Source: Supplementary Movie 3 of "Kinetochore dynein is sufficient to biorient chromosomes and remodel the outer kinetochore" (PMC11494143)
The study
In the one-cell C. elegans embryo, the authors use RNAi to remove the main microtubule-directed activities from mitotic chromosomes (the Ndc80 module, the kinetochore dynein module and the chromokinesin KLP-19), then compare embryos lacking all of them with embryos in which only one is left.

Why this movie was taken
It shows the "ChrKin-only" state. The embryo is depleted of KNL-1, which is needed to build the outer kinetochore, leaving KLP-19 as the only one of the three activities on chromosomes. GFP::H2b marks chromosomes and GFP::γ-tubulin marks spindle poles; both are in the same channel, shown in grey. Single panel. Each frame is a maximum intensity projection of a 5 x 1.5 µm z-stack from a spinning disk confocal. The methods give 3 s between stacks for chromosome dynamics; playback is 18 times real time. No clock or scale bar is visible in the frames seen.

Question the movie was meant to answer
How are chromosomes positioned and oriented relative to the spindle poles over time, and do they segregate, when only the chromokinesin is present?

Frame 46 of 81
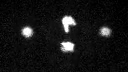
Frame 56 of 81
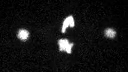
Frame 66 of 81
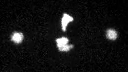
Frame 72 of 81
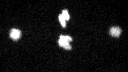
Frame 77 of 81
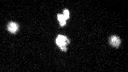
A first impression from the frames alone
The two chromosome groups keep a nearly fixed spacing and drift together sideways across the spindle axis. Seen: by eye on the contact sheets, the group centres stay about 85-100 panel pixels apart from frame 37 to 81, while pole separation grows by roughly half. The pair does not stay symmetric about the axis. The gap's centre lies about 20 pixels on the lower group's side in frame 42, is on the axis near frame 62, and is about 8-20 pixels on the upper group's side in frames 65-81. The inner tip of the upper group, which touched or slightly crossed the axis in frames 31-44, ends clear of it. The notes describe the gap but not this joint drift. Inference: if a core of pole-to-pole microtubules held the groups apart, the gap should stay on the axis. A gap that migrates at nearly constant spacing fits better with something tying or separating the groups directly, such as remnant pronuclear membrane. It also suggests that centring is tight along the axis but loose across it, as a force directed along microtubules would give. Spindle roll, bowing, or pole movement in depth could mimic part of the drift.

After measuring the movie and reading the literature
Two chromosome clumps shift together across the spindle
In the one available movie of a worm embryo whose chromosomes lack kinetochores but keep the motor KLP-19, the two chromosome clumps stay about 5 µm apart and slip together about 2 µm sideways relative to the line joining the spindle poles, and about half of that slip is the poles moving; the cause is untested.

The tests that would settle the cause, meaning microtubule or membrane labels, 3D tracks and more KNL-1-depleted embryos, cannot be run here. What follows is a confirmed movement in one embryo with an untested cause.

The embryo lacks KNL-1, so its chromosomes have no outer kinetochore and only the chromokinesin KLP-19 remains. Its chromosomes gather into two clumps either side of the spindle. Between frames 37 and 81 the poles separate by 49% while clump spacing stays at 23.6±1.2 px, roughly 5 µm. Relative to the straight pole line, the midpoint of the pair moves from +3 px to about -4 to -6 px. Most of this joint shift falls in frames 52-67; before that mainly the lower clump moves, and at the end the clumps approach each other.

The pole line is itself moving. Over frames 42-81 the pole midpoint goes down 4.1 px and the chromosomes up 4.3 px, so only half of the drift is chromosome motion. The line lies in the gap, or within half a pixel of its edge, in 40 of 45 frames. The reader's argument against a microtubule core is therefore weak, since a rocking spindle can bow. My preferred reading is that the spindle middle lags the swinging poles, but the support is modest: chromosomes follow fast pole motion with slope 0.44±0.09, not clearly below the control plate (0.67±0.12), and the blank slate follows equally poorly (0.48) without any net shift. Roll needs both clumps 2-3 µm off-axis in depth and cannot move the poles, yet it may contribute.

For the lasting gap, the literature offers membrane: envelope remnants persist between the parental chromosomes, and their scission fails in CENP-A-depleted embryos even when the spindle is forced to elongate. Membrane alone may not set the distance, because the blank slate, also without KNL-1, closes its gap to 1.2 px by 240 s compared with 5.8 px here. Its spacing is 10.2 px compared with 21.7, and a second blank-slate embryo in Fig. 2a looks similar. That hints at a role for KLP-19, but it rests on one embryo against two, the gaps are equal at 150 s, and balled and strip-like chromosomes differ in geometry.

None of the four other movies shows a sideways drift at held spacing. The paper reports the two clusters and plots only their spread along the spindle. What is left as new is one measured sideways shift, probably ordinary spindle mechanics.

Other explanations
1. Roll about the pole axis: about 0.25. Two-mass rigid roll fits with rms 0.85 px only with both groups 10-14 px (2-3 µm) off-axis in depth on the same side and 33-39 deg of roll; the best fits lie at the edge of the searched depth range. With |depth| <=4 px it fails (rms about 3). Sideways translation leaves 0.50, but that figure uses the mean spacing as reference while roll used frame 37, so the gap between fits is only indicative. Roll cannot move the pole midpoint. No defocus, a weak test in a projection of 1.5 µm steps.
2. Microtubule core as part of the spacing: about 0.35, not exclusive of membrane. The reader's argument against it does not hold: a core need not follow a straight line in a bowed spindle, and the line stays in or at the edge of the gap in 40/45 frames. Against it alone: blank-slate gap falls to 1.2 px at 240 s, 5.8 here.
3. KLP-19 keeps the groups apart: about 0.25. For: spacing at 240 s 21.7 px with it, 10.2 without; a second blank-slate embryo in Fig. 2a is also close (about 9 px by eye). Against: 1 embryo versus 2; the gaps are equal at 150 s (9.8 and 10.0 px) and differ only later; chromosome shape differs (balls versus strips), which alters centroid spacing; the control, which has KLP-19, does merge, though it has kinetochores.
4. Direct tether between clumps: about 0.1. Fast motions barely correlate; no chromatin link at gain 2.5.
5. Segmentation or saturation artefact: <0.05.

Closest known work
Nearest: PMC8956289 (opened): membranes persist between parental chromosomes and scission fails in hcp-3(RNAi), even with forced spindle elongation. Same kinetochore-null logic; different depletion (CENP-A, not KNL-1); in the passages read no cluster spacing or sideways motion. LEFT AS NEW: only the measured joint sideways shift relative to the pole line, in one embryo.
PMC11494143 (source, opened): two clusters without segregation; no transverse tracking.
PMC7544505 (opened): persisting envelope keeps parental chromosome sets separate; kinetochores present.
PMC10634869 (opened): KLP-19 and the midzone; notes that KNL-1 loss gives premature rapid pole separation and no segregation; no cluster spacing in the passages read.
PMC13340844 (opened): pole oscillations and microtubule rigidity; no chromosome lag in the passages read.
Oegema 2001 (kinetochore-null, known here through citations): could not be opened, so it may already show such shifts.

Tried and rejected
Offset versus pole-midpoint correlation (r=-0.78) set aside: offset is defined by subtracting pole position, so independent motions give a similar value; I used the slope of image-frame chromosome motion on pole motion. That slope does not cleanly separate this movie from the control or from the blank slate. Pure roll disfavoured, not excluded. Defocus of one group: none. Chromatin bridge: none at gain 2.5. Drift as a general feature of the paper's conditions: 0 of 4. 'Gap stays on the axis' in the strict sense: rejected; the line passes from one gap edge to the other. Two-means spacing in merged plates only reflects plate length; it shows that the measure detects convergence. Not possible here: 3D tracks, tubulin or membrane label, replicate KNL-1-only embryos.

